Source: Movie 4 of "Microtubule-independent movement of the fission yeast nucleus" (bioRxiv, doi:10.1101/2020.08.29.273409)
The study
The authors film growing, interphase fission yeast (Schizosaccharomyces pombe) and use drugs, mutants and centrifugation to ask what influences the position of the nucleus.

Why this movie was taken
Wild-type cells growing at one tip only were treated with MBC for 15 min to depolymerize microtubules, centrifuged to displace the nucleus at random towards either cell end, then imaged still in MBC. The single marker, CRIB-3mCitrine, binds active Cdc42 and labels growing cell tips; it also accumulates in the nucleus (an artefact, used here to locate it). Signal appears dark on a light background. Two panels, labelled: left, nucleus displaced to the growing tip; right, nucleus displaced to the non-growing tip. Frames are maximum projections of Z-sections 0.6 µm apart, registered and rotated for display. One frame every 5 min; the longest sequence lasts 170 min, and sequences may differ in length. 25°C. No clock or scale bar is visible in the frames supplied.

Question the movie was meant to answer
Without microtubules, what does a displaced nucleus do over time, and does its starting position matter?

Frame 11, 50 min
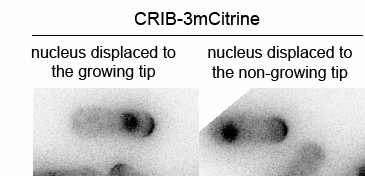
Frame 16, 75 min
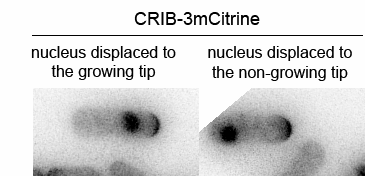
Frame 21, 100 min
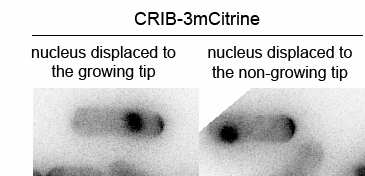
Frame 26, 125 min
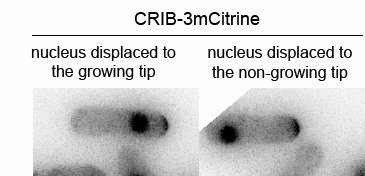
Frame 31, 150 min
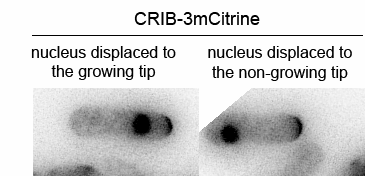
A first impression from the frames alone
Several forward steps of the nucleus coincide with recovery or strengthening of the active-Cdc42 cap. Seen: the CRIB cap looks weak or patchy around 35, 125 and 155-160 min and stronger at about 40-45, 135 and 165 min. The larger nuclear advances noted (40-50, 130-135, 160-165 min) fall in or just after these recoveries, and the 85-90 min step comes while the cap is strong. The match is imperfect: the cap also recovers after a dip near 65 min while the nucleus stays nearly still. Established knowledge: active Cdc42 activates the formin For3, which assembles actin cables from the tip. Inference: nuclear following may be gated by bursts of Cdc42-driven cable assembly, so cap strength rather than extension rate would predict movement. There are only about four events in one cell, the pairing was made after seeing them, and a shared focus or registration change could alter cap brightness and apparent nuclear position together.

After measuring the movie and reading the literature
Cdc42 cap strength does not reliably predict nuclear steps
In one drug-treated fission yeast cell the nucleus moved somewhat further after frames in which the active-Cdc42 patch at the growing tip was bright, but only one of eight other cells with moving nuclei from the same paper showed anything similar and their average was near zero, so a chance pairing is the likeliest reading.

Tests that could not be run come first: there is no actin marker, no raw Z-stack, no sampling faster than 5 min, and no second movie cell with its nucleus displaced to the growing tip. The test that could be run, replication in other cells, came out against the reader's idea.

The movie shows a wild-type fission yeast cell without microtubules whose nucleus, pushed by centrifugation towards the growing tip, follows that tip. The first reader noticed that several forward steps of the nucleus fell near recoveries of the active-Cdc42 cap and suggested that Cdc42 bursts, acting through the formin For3, gate the movement.

Both ingredients are seen. The cap dips at 35, 65 and 125 min, and also at 90 min, which the reader missed; the proposed 155-160 min dip is not distinct. The nucleus advances 0.69 px per 5 min on average, with the larger steps where they were listed. Step SD is 0.83 px, against 0.47 px for the nearly immobile nucleus in the second cell.

The pairing is partial. Cap brightness at the start of a step correlates with the step at r=0.41, above 34 of 34 circular shifts. It holds in both halves of the movie and after registration on the rear cell body, but falls to 0.16 with a noisier rear-edge correction. It was one lag among many in a cell chosen after inspection. The stated rule, that advances come during or just after recovery, does no better than average (1.14 versus 1.21 px, p=0.63), and the large 85-90 min step accompanies a fall in the cap.

Among eight other MBC-treated cells with tip-directed nuclear movement, none reaches 0.41, one reaches 0.31, and the mean is 0.03 (SE 0.06). The recovery rule also fails there (p=0.33). Coupling injected into all eight at 0.3 SD was recovered, so an effect common to all would have been detected, though one present in a few cells might not. These are displayed 8-bit projections, some with saturated caps, and some strains are mutant or tagged.

Fig. 3, which plots this cell, and the text examined use CRIB only as a tip and nucleus marker. The paper's model of diffusion biased by a time-averaged actin gradient already allows irregular steps. Fluctuating Cdc42 at tips is known, with 4-6 min periods that these frames cannot resolve.

I conclude that the dips and steps are there in this one cell, while a general link is not supported; chance is the likeliest, but inferred, explanation.

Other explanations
1. Cdc42 bursts gate For3 cable assembly and hence nuclear steps (about 8%). For: the movement needs For3 (source paper abstract and Results), and r=0.41 in 1 cell. Against: 0 of 8 other cells match it; recoveries do not predict steps. Untested: no actin marker, and 5 min sampling is too coarse for the 4-6 min oscillation periods reported for Cdc42.
2. Shared focus or registration change (about 8%). For: rear-edge steps correlate with nuclear steps at 0.42; rear-edge correction lowers r to 0.16 (that correction is noisy, SD 0.90 px); registration drifts about 2.5 px after 120 min. Against: cap vs lateral edge sharpness r=0.06; rear-body correction leaves r=0.43; cap vs registration step r=-0.10. Edge sharpness is only a proxy, so focus is not ruled out.
3. Tip extension drives both (about 4%). Against: nuclear vs tip step r=0.19; cap vs tip step r=-0.13.

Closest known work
Nearest opened: PMC8015250, the published version of the source (passages read). Same: tip-directed movement without microtubules, dependent on actin cables and distance to the tip. Differs: no cap-intensity vs step analysis in the passages read.
PMC7464287 (passages read): Cdc42-GTP fluctuations and oscillations at fission yeast tips, also before bipolar growth, 4-6 min periods; nothing on nuclear movement in those passages.
PMC5106388 (opened; only references returned): cited by the source for the CRIB-3mCitrine reporter.
PMC1995706 (Martin 2007, For3 regulation by Cdc42): not in the open collection; known from the title and established knowledge only.
PMC2605553 and PMC7814194: search results only, not opened.
None of 7 searches showed a paper linking cap brightness to nuclear steps. What would be left as new is that link itself, which did not replicate.

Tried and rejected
First tracker lost the tip in several cells; replaced by a continuity-constrained edge finder, checked on first and last frame overlays of all 26 cells. Three cap measures, several detrendings, recovery-event test, lags -4 to +5, rear-edge and rear-body registration, 10-min smoothing (main 0.46, eight others mean 0.04), edge-sharpness check, injected positive control. Results at odds with a pure null: rear-corrected main cell r=0.29 at lag +1 (p over lags 0.22), and DMSO cells (10) r=-0.13 at lag -1 (p=0.009; 0.07 over lags). Five MBC cells without movement: r=-0.01 at lag 0 (p=0.93). Four less-saturated moving cells: r=0.00. Sampled p-values printed as 0.000 for the single main cell are bounded by its few shifts and are not quoted. Right-panel frames 31-35 repeat and were dropped. One for3-deletion cell returned no value in a check (missing data, filled). The for3-3GFP cells carry extra GFP at the tip. Movie 7 not opened (limit reached).

